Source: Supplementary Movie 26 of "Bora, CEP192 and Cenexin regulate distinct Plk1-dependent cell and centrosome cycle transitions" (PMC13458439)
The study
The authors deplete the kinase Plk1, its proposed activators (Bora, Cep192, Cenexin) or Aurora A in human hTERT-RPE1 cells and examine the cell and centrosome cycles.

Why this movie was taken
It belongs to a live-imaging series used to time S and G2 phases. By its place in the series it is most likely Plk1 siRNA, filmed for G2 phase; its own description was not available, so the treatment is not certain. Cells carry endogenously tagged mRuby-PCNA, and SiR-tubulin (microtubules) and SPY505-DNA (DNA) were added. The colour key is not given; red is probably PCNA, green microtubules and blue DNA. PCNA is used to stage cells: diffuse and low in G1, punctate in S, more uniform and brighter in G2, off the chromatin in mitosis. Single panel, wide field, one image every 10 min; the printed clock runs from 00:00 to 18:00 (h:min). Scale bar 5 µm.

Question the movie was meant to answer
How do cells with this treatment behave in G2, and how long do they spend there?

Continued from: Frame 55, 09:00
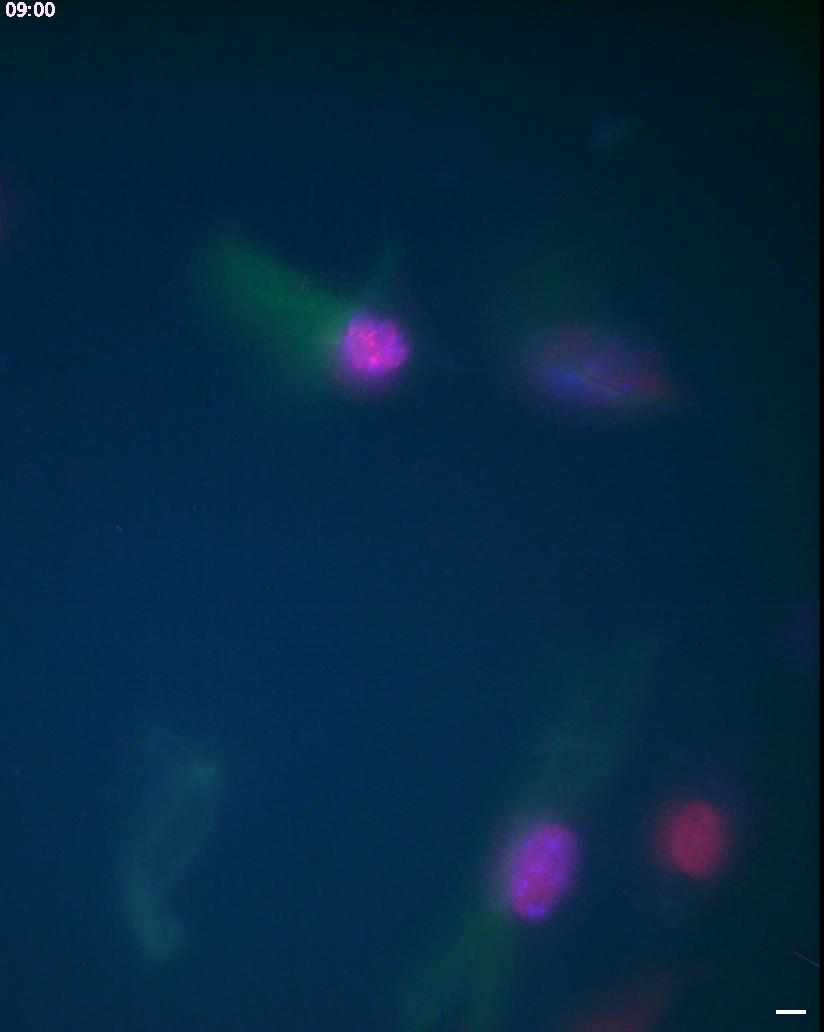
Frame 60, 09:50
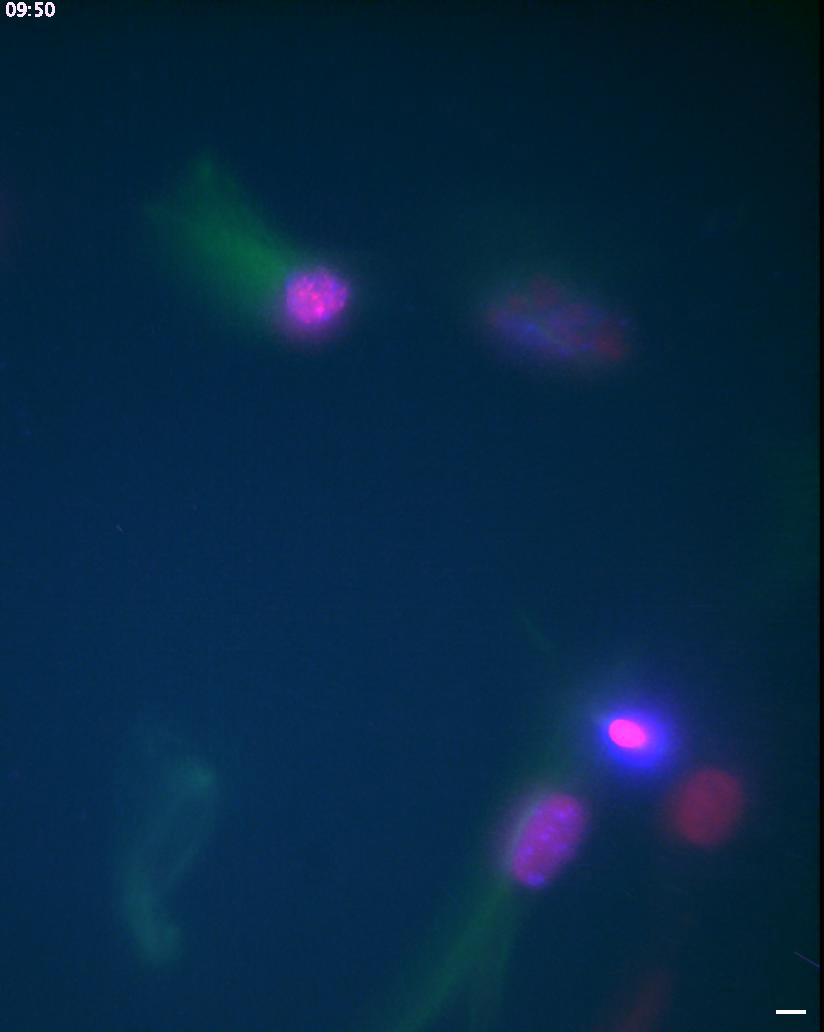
No cell enters mitosis in this interval; the new bright body is most likely a dead cell drifting through. Its DNA is packed into a core only about 5–7 µm across. It appears at the lower edge at 09:30 and lies between the two G2 cells at 09:50, and if the glow at the right edge at 09:40 is the same body, it moved tens of micrometres per frame. That is far too fast for crawling and fits a detached, shrunken nucleus.

The first G2 cell, now more than nine hours past its last foci, keeps diffuse nuclear PCNA without condensing. Its central-lower neighbour, past five hours, also stays in interphase, so a long G2 is becoming plausible there too.

The lobed cell keeps its PCNA foci, supporting continued S phase. Its nucleus follows the leading microtubule array by about 13 µm as the side branch withdraws, leaving one dominant front. The large mottled nucleus beside it now resolves into several rounded, PCNA-filled lobes among patches of DNA, with a microtubule bundle crossing it. It belongs to the cell whose nucleus was creased early on, so a failed division or microtubule-driven deformation is plausible.

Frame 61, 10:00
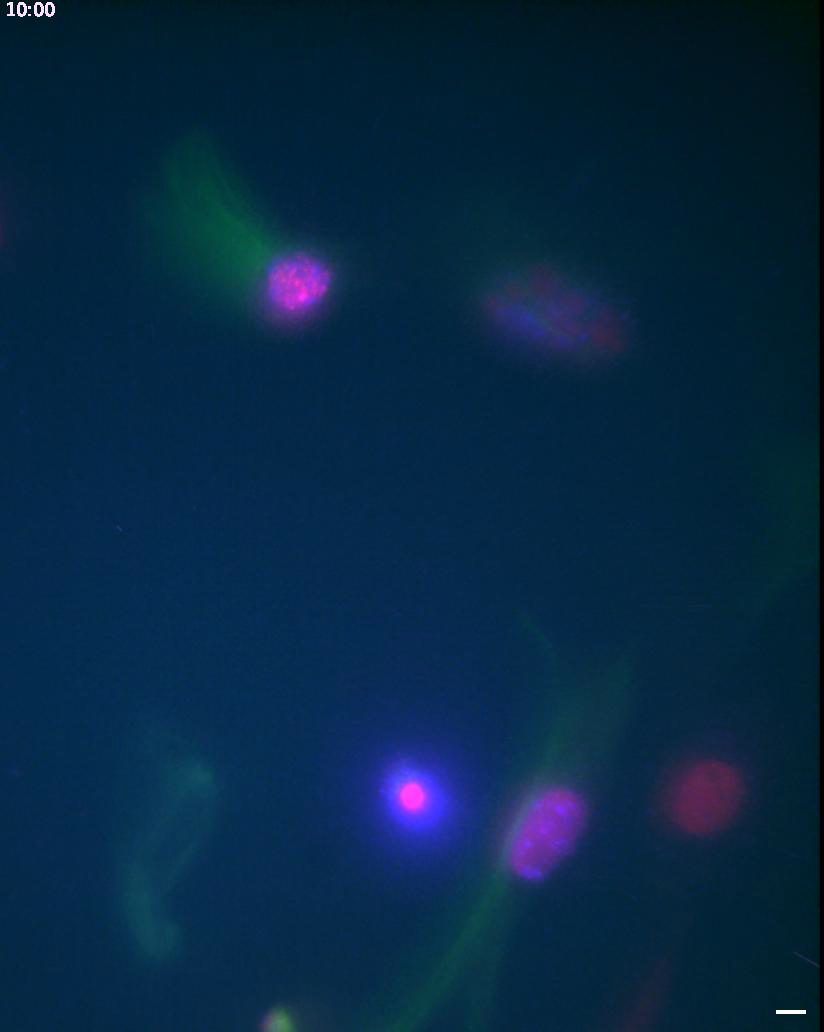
The compact body behaves like a dead, detached cell rather than a mitotic one: it travels about 35 µm in 10 minutes, passing to the other side of the central-lower G2 cell. Its dense DNA core looks rounder and smaller than before, which fits a pyknotic nucleus tumbling in the medium.

The central-lower cell, between five and six hours past its last PCNA focus, remains in interphase. Its clamp is still spread through the nucleus among a few DNA-dense spots, with no general condensation. Microtubules now show more clearly on the side opposite its long process, so it may be spreading a second front, though a focus shift could reveal an existing one. The first G2 cell, about nine hours in, also keeps diffuse nuclear PCNA.

The lobed cell retains many PCNA foci, probably still replicating, and its nucleus advances about 4 µm toward its leading microtubules. A small, bright, tubulin-positive body reaches the lower edge; it could be a rounded cell or a dying fragment.

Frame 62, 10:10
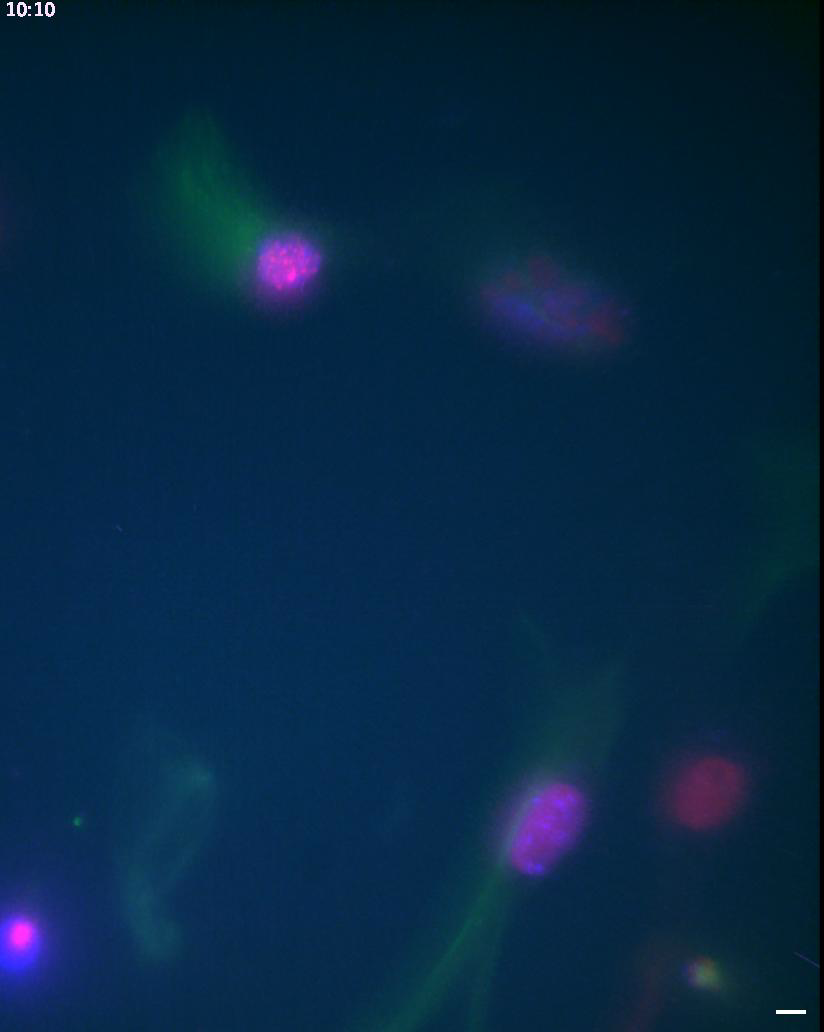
The living cells hold their cell-cycle states over these ten minutes, and the largest movement comes from dead material. The pyknotic body moves about 70 µm, away from the G2 cells, further support for a detached dead cell carried by the medium. The small tubulin-positive body has left its place at the lower edge, and a similar one lies below the first G2 cell. If they are the same, it also moved about 70 µm, favouring a loose fragment over an attached, rounded mitotic cell.

The central-lower G2 cell keeps PCNA within its nucleus, the same scattered DNA-dense spots, and microtubules on both sides, with no spindle. The first G2 cell likewise keeps a smooth, PCNA-filled nucleus, so neither shows mitotic entry.

The lobed cell still carries PCNA foci, so it is probably replicating. Its nucleus and leading microtubules advance together by roughly 4 µm, as in steady migration.

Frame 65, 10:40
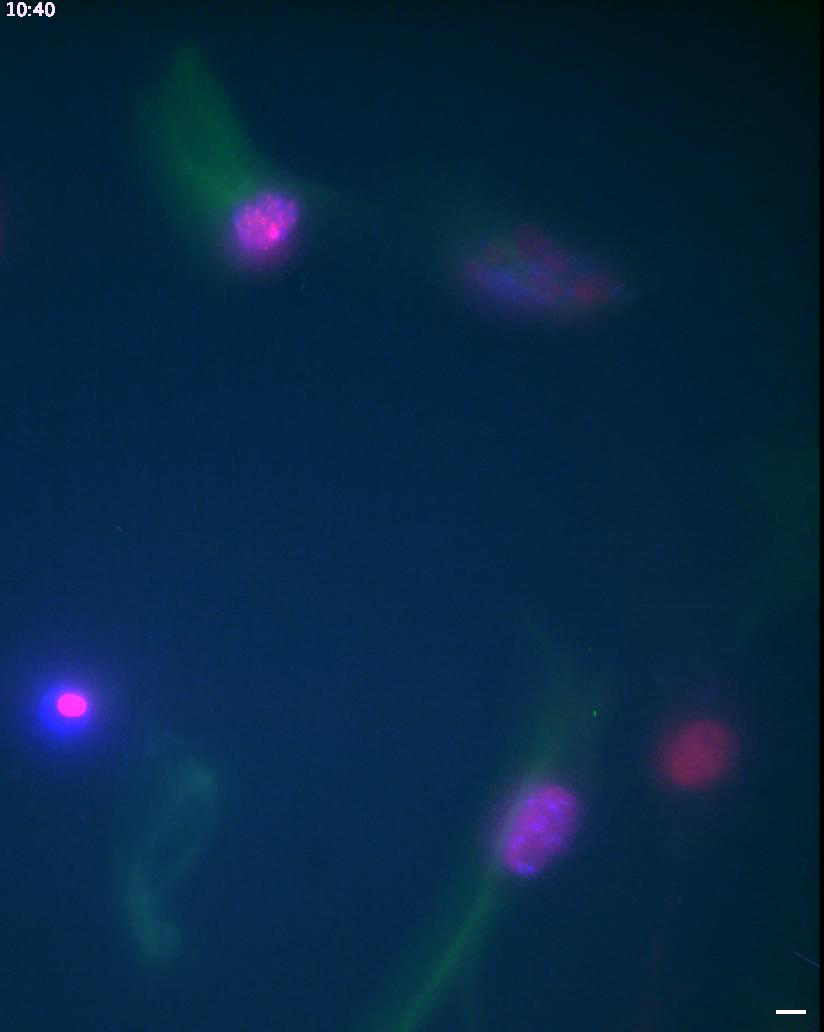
The two G2 cells still show no mitotic entry. About nine and a half hours after losing its foci, the first keeps dim, diffuse PCNA inside its nucleus, which migrates about 6 µm. Its neighbour, now about six hours past its last focus, keeps the same DNA-dense spots and nuclear PCNA. Its long microtubule process continues while a side branch fades, so its cytoskeleton remains in interphase. Low Cdk1 activity would explain both cells, but so would withdrawal into quiescence.

The lobed cell retains many PCNA foci, so it is probably still replicating. Its nucleus moves about 7 µm behind an advancing microtubule front, while the neighbouring G2 nucleus barely moves, so this is crawling rather than stage drift.

The pyknotic body reverses direction and leaves focus at 10:30 before reappearing, further evidence of floating dead material. The small tubulin-positive body shifts by 10:20 and is gone by 10:30, also favouring loose debris over a mitotic cell.

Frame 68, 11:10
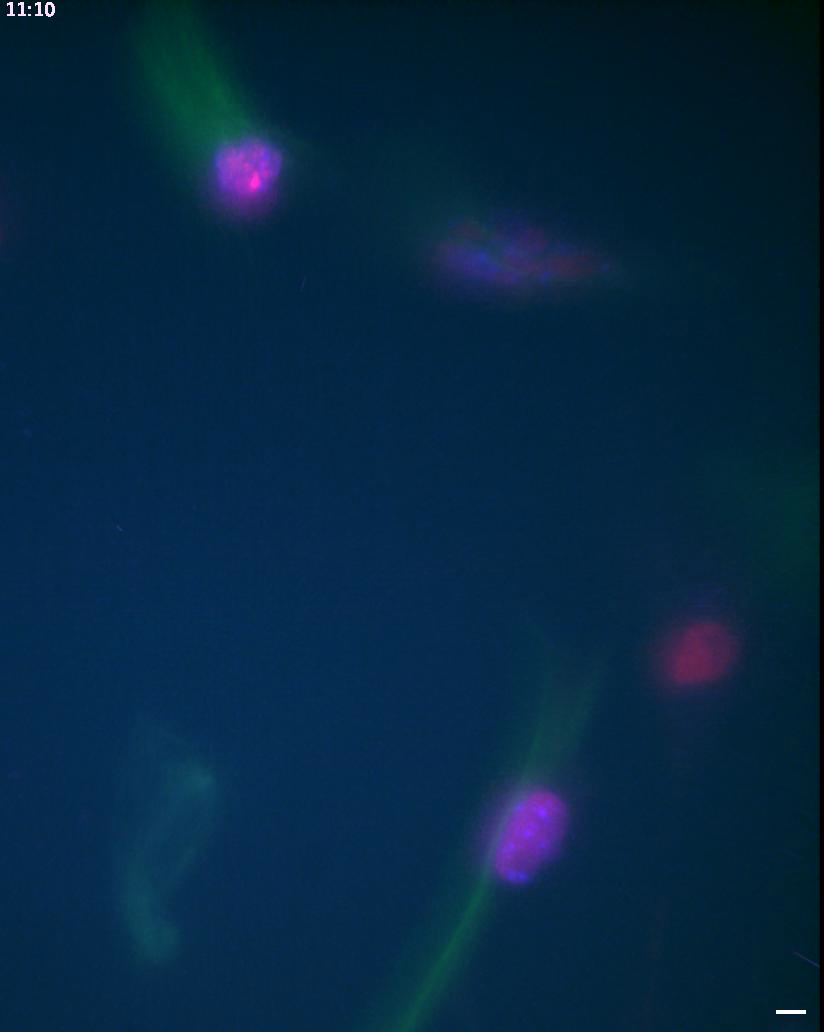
Both G2 cells stay in interphase and put their microtubules to use in migration and spreading. The first, about ten hours past its last PCNA foci, moves its nucleus about 17 µm in 30 minutes, nearly three times as far as in the previous half hour. Its clamp remains diffuse and nuclear, with no condensation, so it has not rounded up for mitosis. Its neighbour, about six and a half hours in, barely moves, but the microtubules opposite its long process resolve into clearer bundles, supporting a second front. Low Cdk1 activity or quiescence still explains both.

The lobed cell advances its nucleus about 9 µm as its microtubule front reaches the field edge. One bright PCNA focus persists at the nuclear rear while the others look less distinct by 11:10, perhaps late S phase, though focus could do this.

The pyknotic body is gone by 10:50, consistent with floating. A faint tubulin-positive structure without a visible nucleus stays fixed, possibly a cell remnant.

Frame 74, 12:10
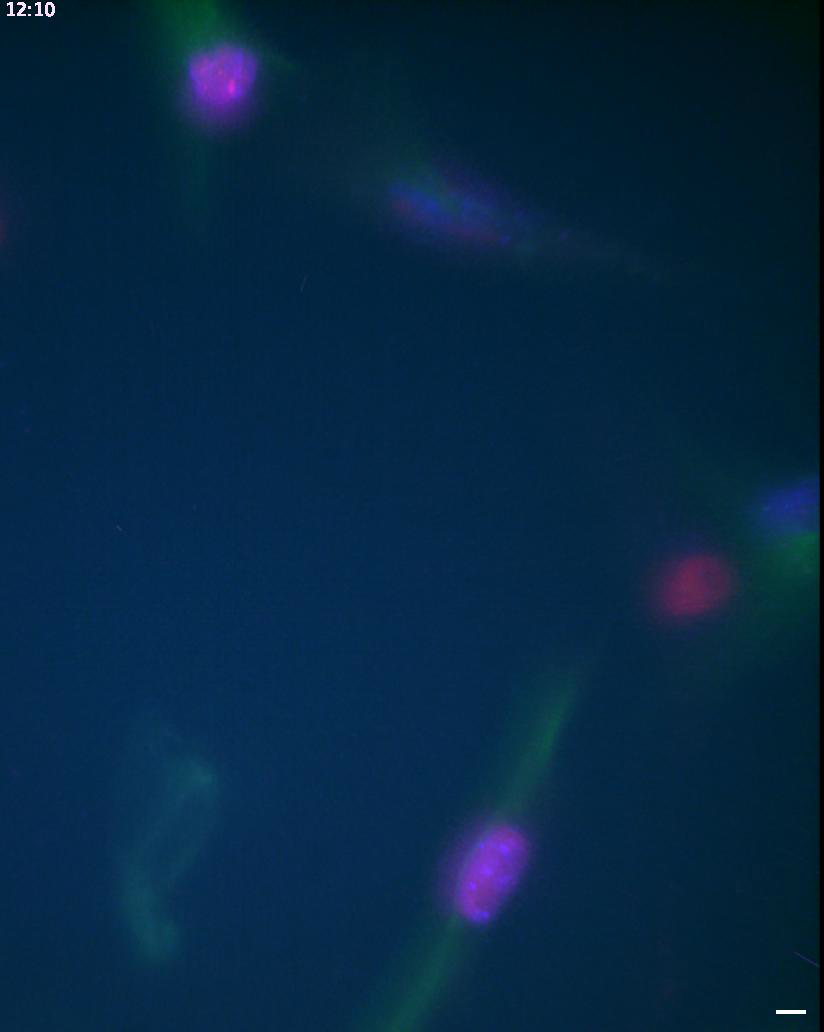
The lobed cell is nearing the end of S phase. Its many PCNA foci give way to one bright focus at the nuclear rear, which peaks at 11:50 and is smaller but still distinct at 12:10, while the clamp elsewhere becomes more even and weaker. One late-replicating block is probably still being copied, so its G2 clock has not started. It continues crawling as this happens, its nucleus moving about 16 µm behind the microtubule front.

The two G2 cells stay in interphase about twelve and seven and a half hours after losing their foci. Both keep PCNA nuclear, so neither has opened its envelope, which strengthens the case for a prolonged G2 or withdrawal into quiescence. The second moves its nucleus about 9 µm along its long process while the opposite microtubules narrow into one bundle, so my proposed second front now looks more like a trailing tail.

A cell with little PCNA, possibly in G1 or quiescent, enters at the right behind its microtubule array.

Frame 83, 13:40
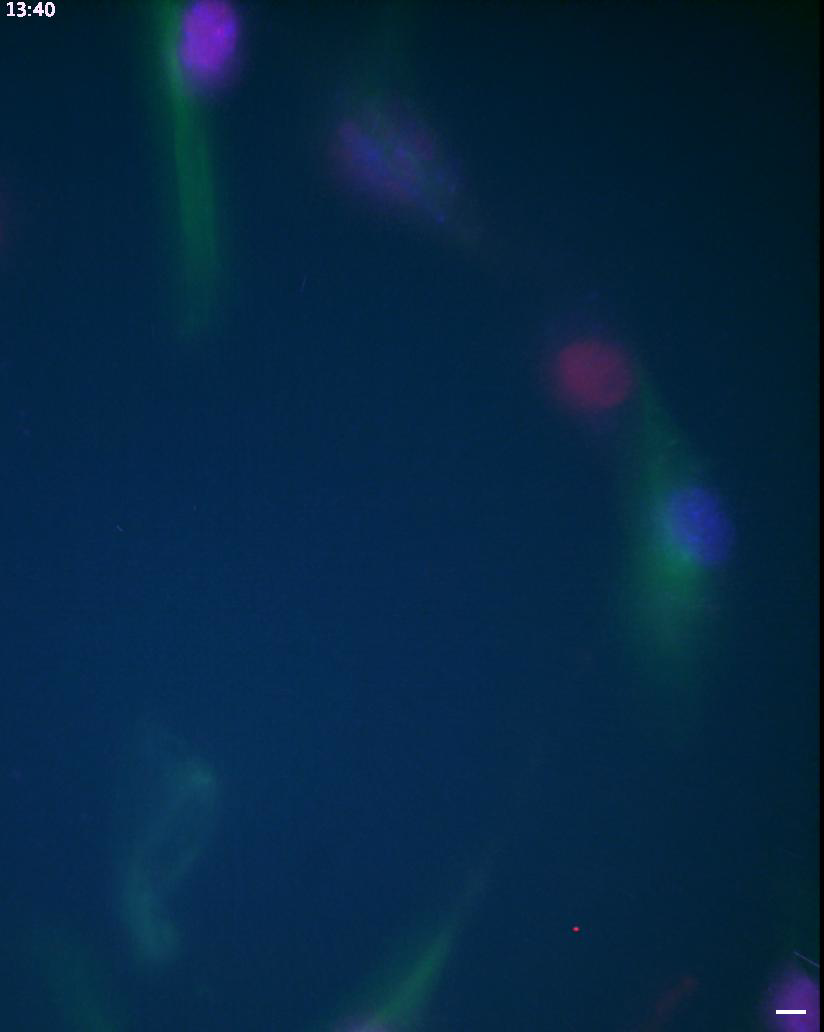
The two G2 cells still do not enter mitosis, and one is now lost to follow-up. The lower one, which keeps nuclear PCNA while visible, migrates out through the lower edge by about 13:20–13:40, undivided almost nine hours after its last focus. The microtubule process behind it tapers and shortens toward its nucleus, consistent with a trailing tail. The first G2 cell, past thirteen hours, moves its rounding nucleus nearly 40 µm past the low-PCNA neighbour. Its clamp is still nuclear, but its total nuclear PCNA signal has fallen by about 40% since 04:00, against about 10% in the lower cell. Falling PCNA is an early mark of cell-cycle exit in RPE1 [PMC5464964], so this cell may be leaving the cycle rather than waiting below the Cdk1 threshold.

The lobed cell has probably finished S phase: its rear focus is still detectable around 13:10 but gone by 13:40, and PCNA is even, placing its G2 start at about 13:10–13:40. Its nucleus stalls near the upper edge after 13:00, while microtubules extend roughly 15 µm farther behind it, perhaps beginning another polarity reversal.

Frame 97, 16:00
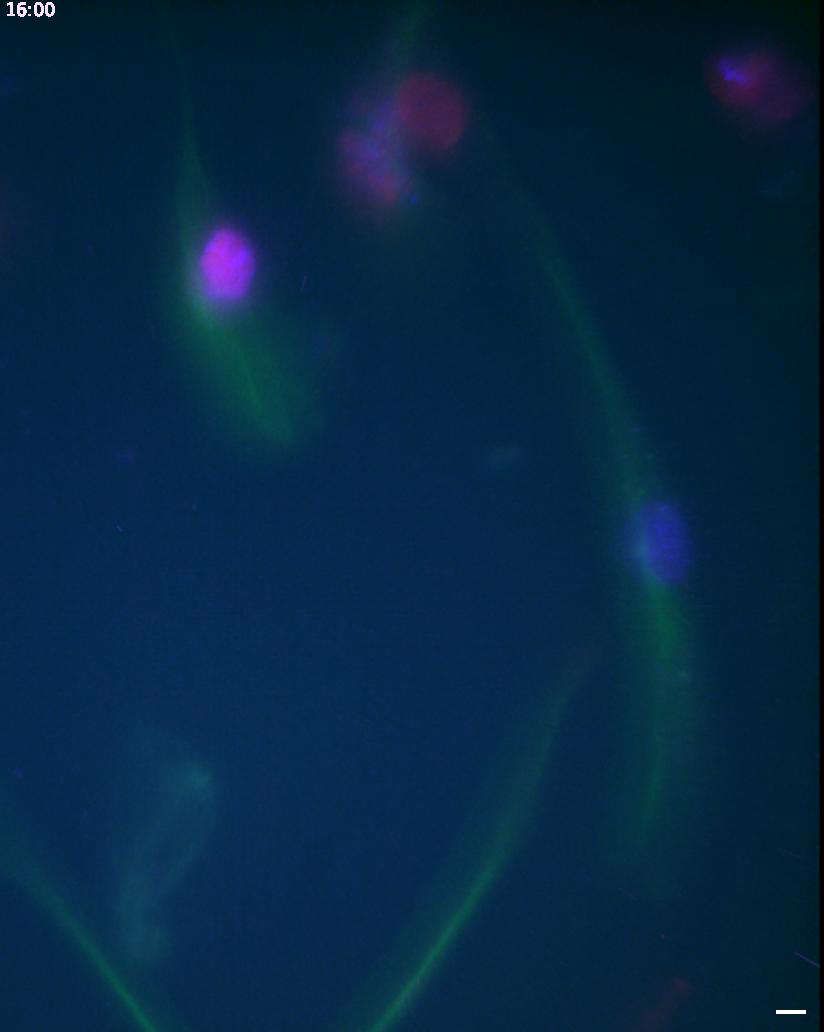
The lobed cell completes the polarity reversal I suspected: its nucleus moves nearly 40 µm away from the upper edge after 14:00, fastest between 14:30 and 15:10, as the microtubules ahead open into a fan and the opposite side thins to a tail. Its PCNA stays bright and even, supporting S-phase exit, so it is about two and a half hours into G2.

The first G2 cell, between 15 and 16 hours, migrates some 50 µm until its nucleus adjoins or overlaps the multilobed, mottled one. Its PCNA stays nuclear, so the envelope is probably intact, consistent with prolonged G2 or quiescence.

By 15:40 another cell appears at the upper right, with compact off-centre DNA beside diffuse PCNA at 16:00. PCNA spread outside condensed DNA fits mitosis, but no spindle is visible and it may be dying.

The low-PCNA cell stretches microtubules both ways. The process at the lower edge shortens until about 14:40, then a process grows back into the field by roughly 50 µm by 16:00; if it belongs to the departed G2 cell, that cell has turned its front around, but its nucleus is out of view.

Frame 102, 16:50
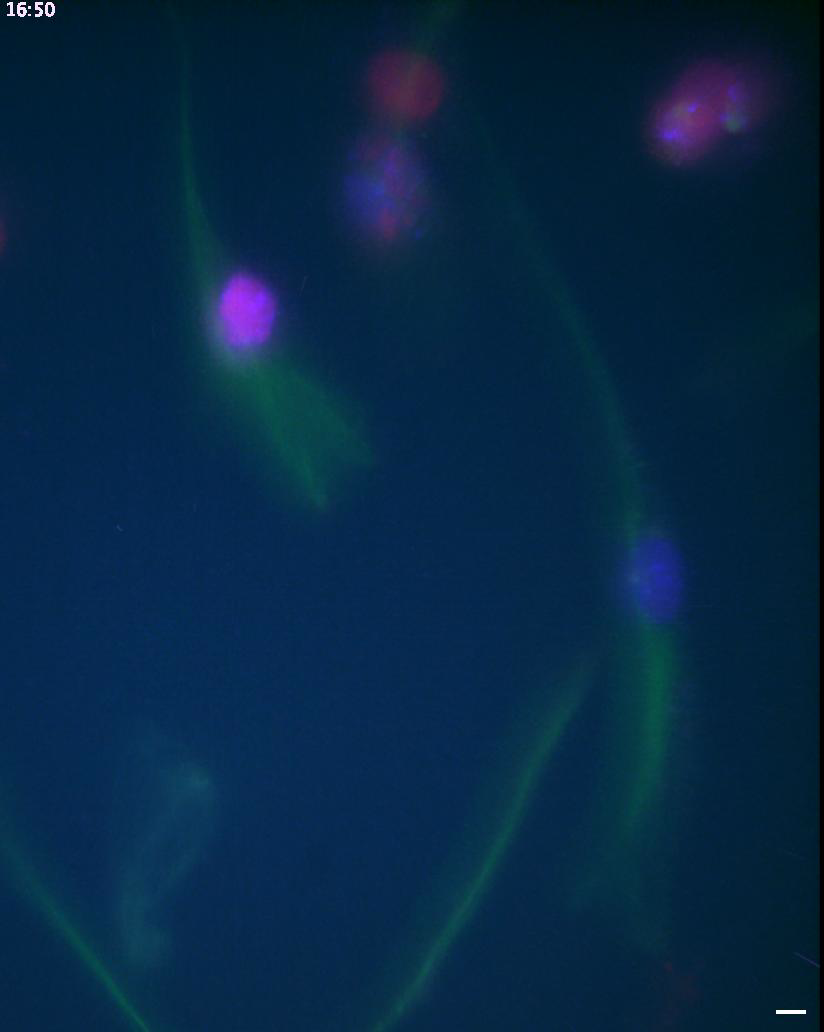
The cell at the upper right is probably mitotic or dying, and it is the only one whose DNA reorganises. Its compact DNA mass lengthens by 16:20 and from 16:30 breaks into unequal clumps spread over about 10 µm, with PCNA diffuse around them. By 16:50 two tubulin foci lie about 9 µm apart, each next to DNA clumps. Anaphase would explain separation this fast, but the clumps stay scattered rather than forming two even sets, and no cleavage furrow appears. Chromosomes scattered on a faulty spindle, as Plk1 loss can produce, two overlapping cells, or apoptotic fragmentation therefore remain possible.

The lobed cell, now about three and a half hours into G2, keeps bright nuclear PCNA. Its nucleus advances about 8 µm as the leading microtubule fan splits into two lobes, so it is still crawling.

The first G2 nucleus and the mottled one move apart, so they were overlapping, not fusing. The former, more than 16 hours after its foci, stays smooth and PCNA-positive, but its scant DNA signal leaves envelope integrity uncertain. The low-PCNA cell advances its nucleus about 6 µm and extends its lower microtubules.

